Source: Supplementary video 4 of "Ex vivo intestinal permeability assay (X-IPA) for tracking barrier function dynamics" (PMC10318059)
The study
The authors keep intact gut pieces from 14-day-old C57BL/6 mice alive in a culture device, infuse fluorescent FITC-dextran (4 kDa) into the lumen, and measure how much reaches the surrounding medium as a readout of gut permeability.

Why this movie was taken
It tests a metabolite made by gut microbes, the polyamine putrescine. Colons receive FITC-dextran in sterile medium alone (Ctrl) or with 33, 66 or 100 mM putrescine, one row each, top to bottom. Left column: green FITC-dextran fluorescence from a digital microscope. Middle column: pseudo-colours showing FITC-dextran fluorescence intensity in the medium; the uniform dark blue band is the segmented colon, excluded from measurement. Right: plot of normalized mean fluorescence intensity (MFI) of the medium for single colons (green, Ctrl; purple solid, dashed and dash-dot, 33, 66 and 100 mM), with the time printed above. Images are 10 min apart, printed from 10 to 220 min. No scale bar.

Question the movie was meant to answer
Does luminal putrescine alter the passage of FITC-dextran from the colon into the medium over time, and does dose matter?

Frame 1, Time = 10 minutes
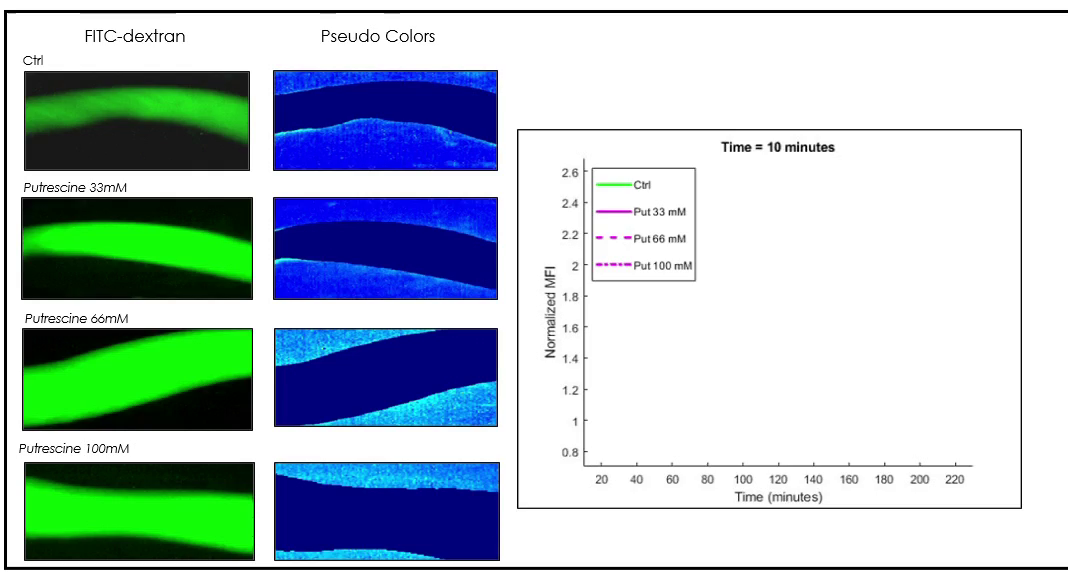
Each row is a living mouse colon used as a sealed tube, its lumen fed with FITC-dextran and its outer surface bathed in medium. The main barrier is a single layer of epithelial cells under mucus, joined by tight junctions of claudins, occludin and ZO proteins. Dextran of 4 kDa has no dedicated transporter, so it is expected to cross mainly between cells, through the low-capacity leak pathway or sites of damage. It must then diffuse through lamina propria, muscle and serosa, so its appearance in the medium reports delayed passage across the whole wall.

Putrescine is the test. Colonocytes take up polyamines, which in other work support epithelial renewal and junction proteins, but tens of millimolar could instead stress the cells or loosen their contacts.

At 10 minutes all four lumens already hold tracer, and the gut wall confines most of it: the colons are bright against dark medium, with no visible plume. The control lumen is dimmer and the others look saturated, so luminal loads cannot be compared. The medium already reads higher at 66 and 100 mM; this could be early leakage, but glare or starting background could also explain it. The plot is still empty, so no putrescine effect can be inferred yet.

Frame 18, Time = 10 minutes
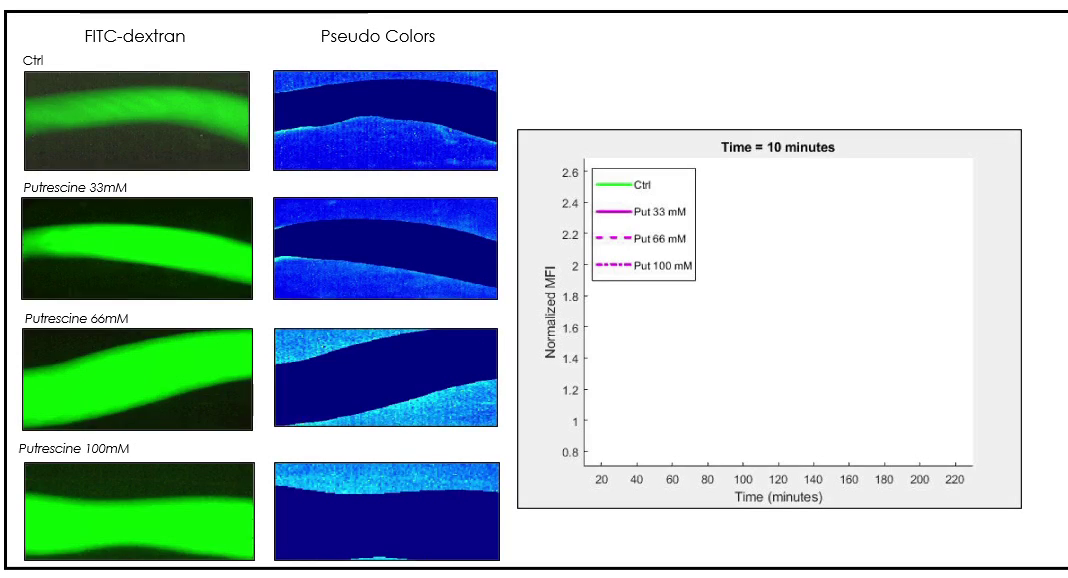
The epithelium is still holding most of the tracer in all four colons, and what changes here is mainly the posture of the gut wall. The 100 mM colon shifts sideways and takes on a shallow waist, nearly filling the strip of medium below it, while the indentation in the control wall becomes shallower; the 33 and 66 mM colons keep their shape. Smooth muscle driven by the enteric nervous system probably does this, since explanted colon often keeps contracting, but slack in the tube or a change in luminal pressure could also move it. With one displayed colon per dose, the movement cannot be tied to putrescine.

No FITC-dextran plume leaves any wall. The faint lift in the dark fluorescence backgrounds is not leakage, because the plot margin greys at the same moment. The medium remains higher at 66 and 100 mM, as before, so that difference was present at the start and does not yet show a rise. With no curve plotted, permeability remains untested.

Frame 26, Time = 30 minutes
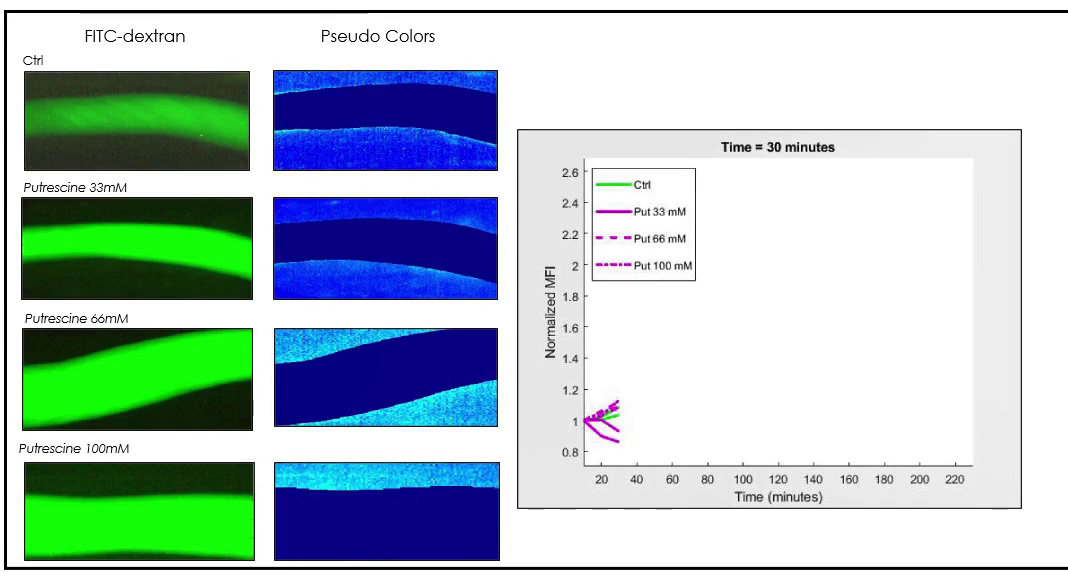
The first permeability readings now separate, but not yet by a clear high-dose effect, and all four colons still hold most of their tracer. Relative to its own 10-minute value, the medium around the 66 and 100 mM colons rises by about 8-13%, while one control rises about 4% and the other about 9%, level with the lowest high-dose trace. The two 33 mM traces fall instead, to roughly 0.93 and 0.86. Each dose is therefore followed in two colons, although only one is displayed.

The rise at higher doses would fit early paracellular leak, but the similar rise in an untreated colon and the absence of a local plume leave this open. The fall at 33 mM cannot mean dextran returning to the lumen, against its gradient. More likely, early stray tracer is dispersing or glare is changing, with too little new leak to offset it; a tighter epithelium is possible but unproven.

The 33 mM colon's dim, tapered end fills with tracer, and the 100 mM waist shallows, probably through muscle relaxation or luminal flow. Such movement also changes the medium being measured, so a dose effect remains tentative.

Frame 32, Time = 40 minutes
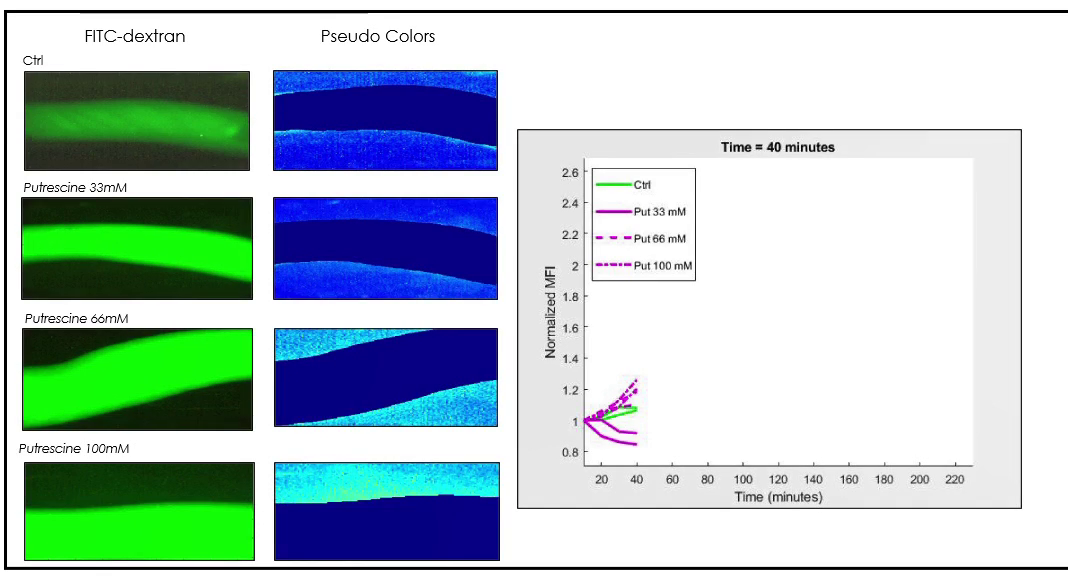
The barrier is beginning to look leakier at the higher putrescine doses. Three of the four high-dose traces steepen, one 100 mM colon to about 1.26 times its start and the other 100 mM colon and one 66 mM colon to about 1.2, while the second 66 mM colon stays near 1.1, close to controls at about 1.07-1.09. The steepening fits dextran having to diffuse through the wall before reaching the medium. Other work links putrescine at about 10 mM to higher mucosal permeability to macromolecules (cited in PMC3911798), so tens of millimolar could loosen junctions directly, or add enough osmotic load to shrink epithelial cells; neither mechanism is tested here.

Around the 100 mM colon, the medium brightens across the visible strip, most strongly near part of the wall. This suggests distributed leakage rather than a focused jet, but the colon has also shifted, so scattered luminal light and a changed measurement area may contribute. The 66 mM colon bends more sharply without a comparable change in its medium.

At 33 mM the fall slows, with traces near 0.92 and 0.85. That favours early stray tracer settling over progressive barrier tightening. Dose dependence looks more plausible, but overlap with controls keeps it unproven.

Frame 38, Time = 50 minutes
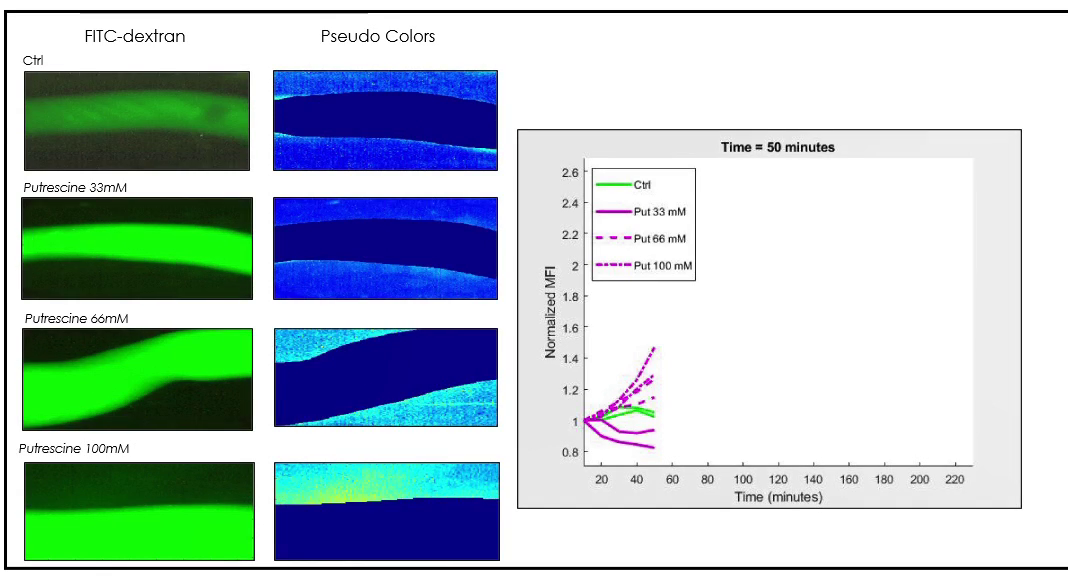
The barrier in one 100 mM colon is now failing faster than in any other. Its medium climbs from about 1.26 to 1.47 times its start, while the second 100 mM trace and the higher 66 mM trace reach only about 1.26-1.29 and the lower 66 mM trace about 1.15. Controls slip back to about 1.03-1.05, so all high-dose colons now sit above them, which strengthens the case for a putrescine effect. The acceleration could mean that junctions or cells are still deteriorating, or that dextran is still loading the outer wall layers before flux becomes steady.

Around the displayed 100 mM colon, tracer is strongest beside one stretch of wall and fades outward. That suggests uneven leakage, more regional than I implied earlier, though luminal glare could contribute.

The 66 mM colon bends sharply, probably through muscle contraction, and a dark patch in the control lumen may be displaced contents or a bubble. The 33 mM traces, near 0.94 and 0.82, show no net leak, consistent with a dose threshold.

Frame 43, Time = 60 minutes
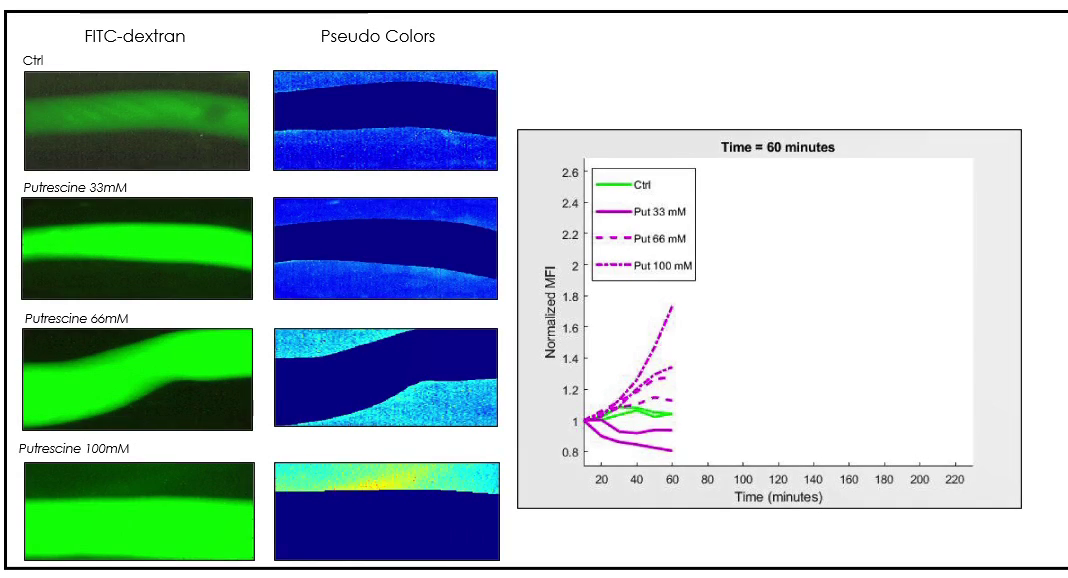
The wall of one 100 mM colon keeps losing its hold on dextran, while leak from the other high-dose colons slows. Its medium rises from about 1.47 to 1.73 times its start, a larger step than the last, whereas the second 100 mM trace reaches only about 1.34, the upper 66 mM about 1.28, and the lower slips to 1.13. Simple loading of the wall should affect similar colons alike, so this split favours worsening damage in one tissue, perhaps junction opening or epithelial cell loss; neither is visible.

The displayed 100 mM colon is probably that leaky one: tracer intensifies beside the middle of its wall and spreads outward, supporting a regional leak. The colon also shifts into the measured strip, however, so luminal glare may inflate the rise.

Controls stay near 1.04 and the 33 mM traces near 0.94 and 0.80, so both barriers still hold. High doses favour leakage, but individual colons differ widely.

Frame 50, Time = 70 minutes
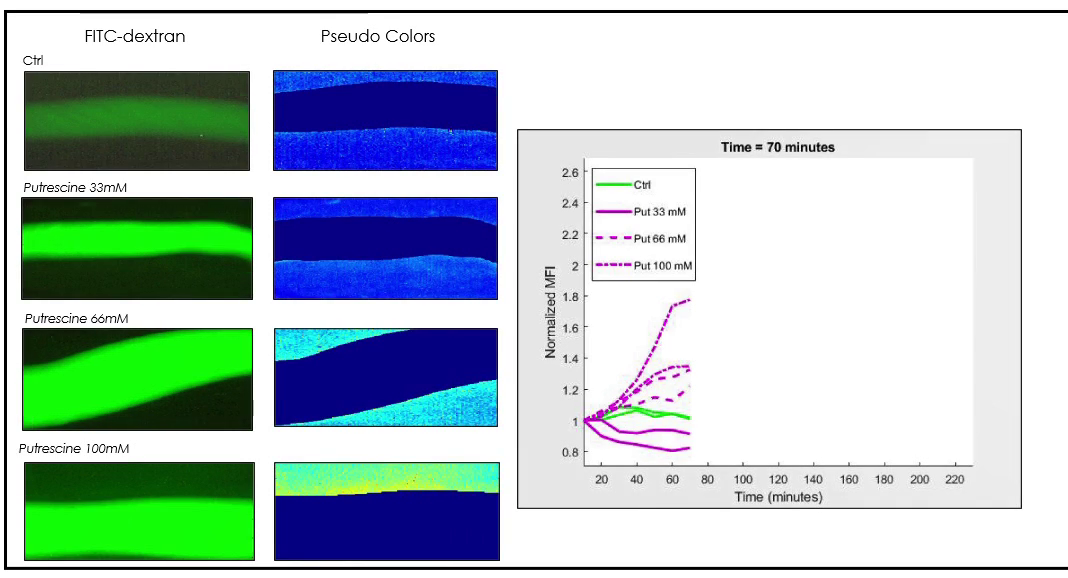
The leak from the most permeable 100 mM colon has almost stalled: its medium gains only about 0.05, to 1.78, after a rise of about 0.26 in the previous step. This weakens my view of steadily worsening damage. A burst of leak may have subsided, or tracer may be escaping the measured strip. A falling gradient cannot be judged, because this lumen is too bright for a modest loss of tracer to show. In the displayed 100 mM colon, the bright patch gives way to a more even band along the wall, as if diffusion and gut movement had spread it.

At 66 mM the traces climb to about 1.33 and 1.22, the upper nearly matching the second 100 mM colon at 1.35, so leak is not strictly graded with dose. The displayed 66 mM colon straightens, probably as muscle relaxes, which may also alter the reading. The control's dark patch disappears, favouring mobile contents or a bubble over a wall defect. The control lumen, the only one not saturated, has meanwhile dimmed by about a third since the early images although its medium has hardly changed, so bleaching, dilution or flow may be at work rather than leak.

Controls drift to about 1.02 and the 33 mM colons stay below 1, still showing no net leak.

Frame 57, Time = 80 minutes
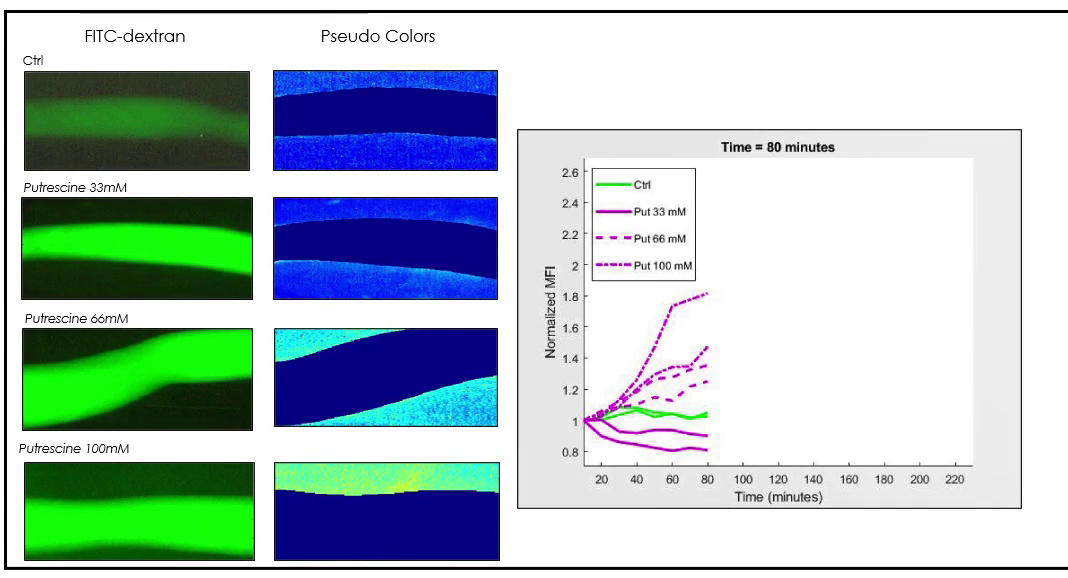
The second 100 mM colon now loses its hold on dextran: its medium jumps from about 1.35 to 1.47 times its start after a flat step, while the leakiest one creeps only to about 1.82. Leak thus seems to come in episodes that differ between colons, as if junctions or patches of epithelium give way at different times; unsteady mixing of the medium could also produce such steps. Around the displayed 100 mM colon, a mild patch of tracer again extends outward from the wall without overall brightening, which fits the near-plateau.

Both 66 mM traces edge up, to about 1.36 and 1.25, so the two doses begin to separate. Controls stay near 1.02-1.05 and 33 mM colons near 0.90 and 0.81, showing no net leak.

The 66 mM and control colons narrow and dim locally, probably as muscle contracts and displaces luminal tracer. The measured outline does not yet show these bends, so my earlier links between posture and same-time readings were too confident.

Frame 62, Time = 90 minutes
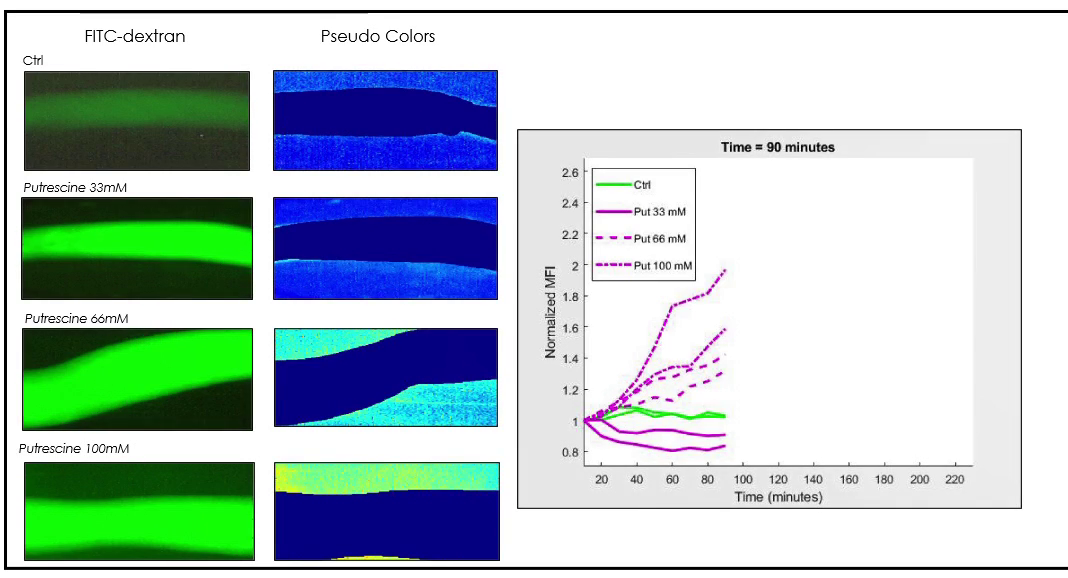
The high-dose colons now leak together and in dose order. The leakiest 100 mM colon resumes its climb, from about 1.82 to 1.97 times its start, and the second goes from 1.47 to 1.59, while the 66 mM pair gain less, reaching about 1.42 and 1.32. This renewed rise shows that the earlier near-plateau was a pause, not a resealed barrier or a spent gradient, and the shared rise weakens my idea of episodes timed separately in each colon. Flat controls, near 1.03, argue against a general brightness drift.

Around the displayed 100 mM colon the mid-wall patch is gone. Tracer is now highest toward one end, and a sliver of medium newly exposed on the opposite side is also bright, suggesting leakage along more than one stretch of wall, though luminal glare could add to it.

The 33 mM colons stay near 0.91 and 0.84, still without net leak. The control and 66 mM bends relax in the fluorescence view, consistent with reversible muscle contraction; the measured outlines only now register them.

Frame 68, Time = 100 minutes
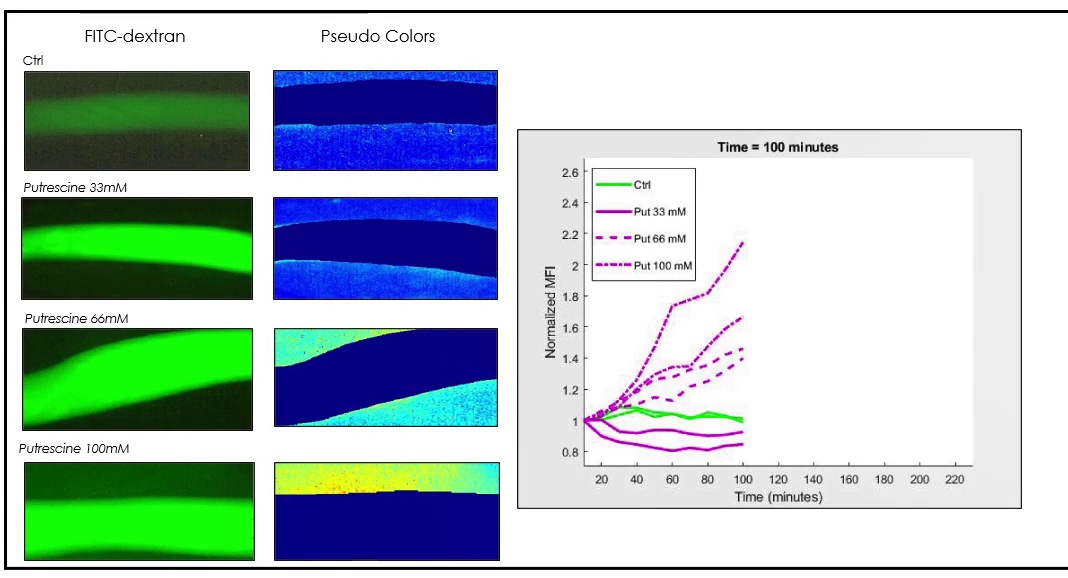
Dextran keeps crossing the wall of every high-dose colon, and the leakiest 100 mM tissue loses its hold fastest. Its medium rises from about 1.97 to 2.15 times its start, slightly more than in the last step, so luminal tracer is not yet limiting. The second 100 mM colon slows, reaching about 1.67, while the 66 mM pair reach about 1.46 and 1.40. The lower 66 mM trace gains as much as that second 100 mM colon, so dose order holds for accumulated leak but not for its current rate.

Around the displayed 100 mM colon, high signal now spans most of the visible medium, fitting broad leakage or mixing of tracer from several sites. The fluorescence view still shows medium on the opposite side, but the measured area no longer includes it, so leakage there goes unmeasured.

The control outline straightens, yet its readings stay near 1.0. The 33 mM colons remain near 0.93 and 0.85 despite their bright lumen. Neither posture nor luminal brightness alone therefore easily explains the sustained high-dose rise, which probably reflects paracellular opening or epithelial injury.

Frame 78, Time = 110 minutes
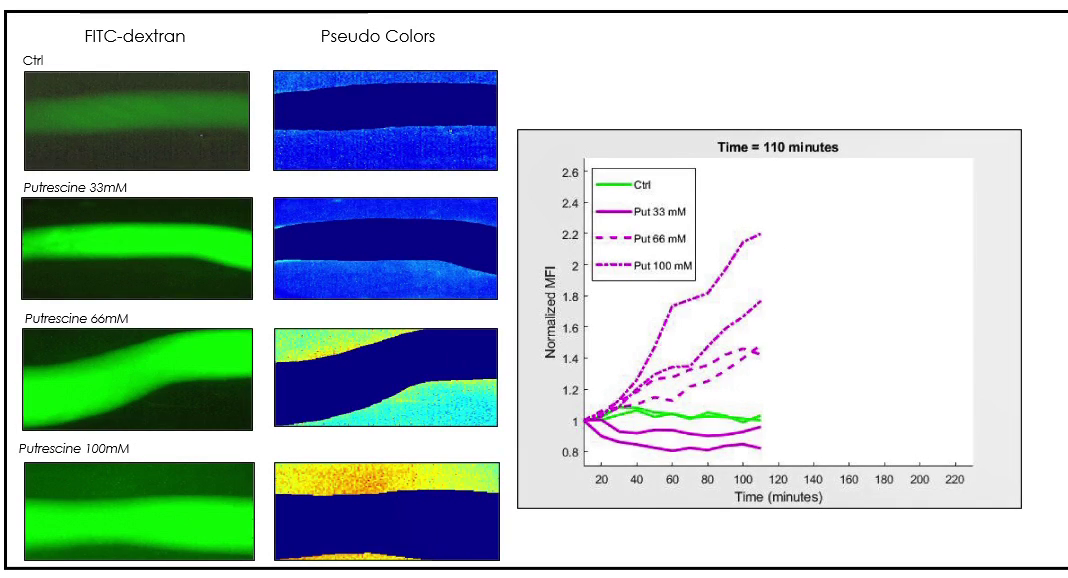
The high-dose walls keep passing dextran, but the leakiest 100 mM colon slows again, gaining only about 0.05 to reach 2.20 times its start, while the second climbs steadily to about 1.77. The slowing resembles the earlier pause, so it need not mean resealing. The bright lumen does not rule out a falling gradient either, because saturation would hide modest tracer loss.

The displayed 100 mM colon narrows at a waist, probably by muscle contraction, and uncovers medium on its opposite side. Tracer is high on both sides there, strengthening the case for leakage around that stretch, although luminal glare may add to it.

The 66 mM traces cross: the initially less leaky colon rises to about 1.49, while the other dips to about 1.43. The displayed 66 mM colon is probably the rising one, because its medium brightens at the same pace, most strongly along one side of the wall. Its new S-bend therefore cannot explain the partner's dip. Dextran is unlikely to be re-entering that lumen, so uneven mixing or movement of the colon not shown is likelier. The 33 mM colon also bends, yet its group stays near 0.96 and 0.82, with controls near 1.0, still without clear net leak.

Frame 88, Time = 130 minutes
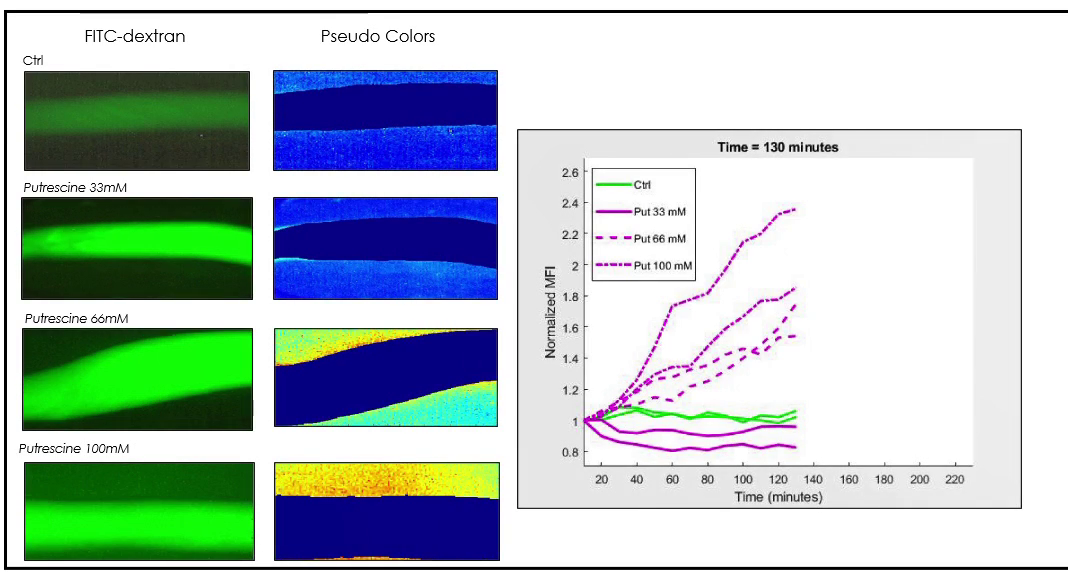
The barrier at 66 mM now gives way fastest in one colon: the initially less leaky tissue climbs from about 1.48 to 1.75 times its start, gaining more than either 100 mM colon. This late acceleration suggests delayed junction opening or epithelial injury, so dose may affect when leak speeds up as well as its extent. The other 66 mM trace recovers from its dip to about 1.54, then flattens, supporting mixing or movement as the cause of that dip.

In the displayed 66 mM colon, tracer concentrates along one side of the wall, suggesting uneven leakage. The S-bend straightens and one end later narrows and dims, probably through muscle activity, so luminal glare may contribute to that edge.

The leakiest 100 mM colon rises to about 2.32, then only 2.36, so its slowing at 110 minutes was another pause. The second pauses, then reaches about 1.85. Controls, near 1.02-1.06, and 33 mM colons, near 0.96 and 0.82, show no sustained net leak.

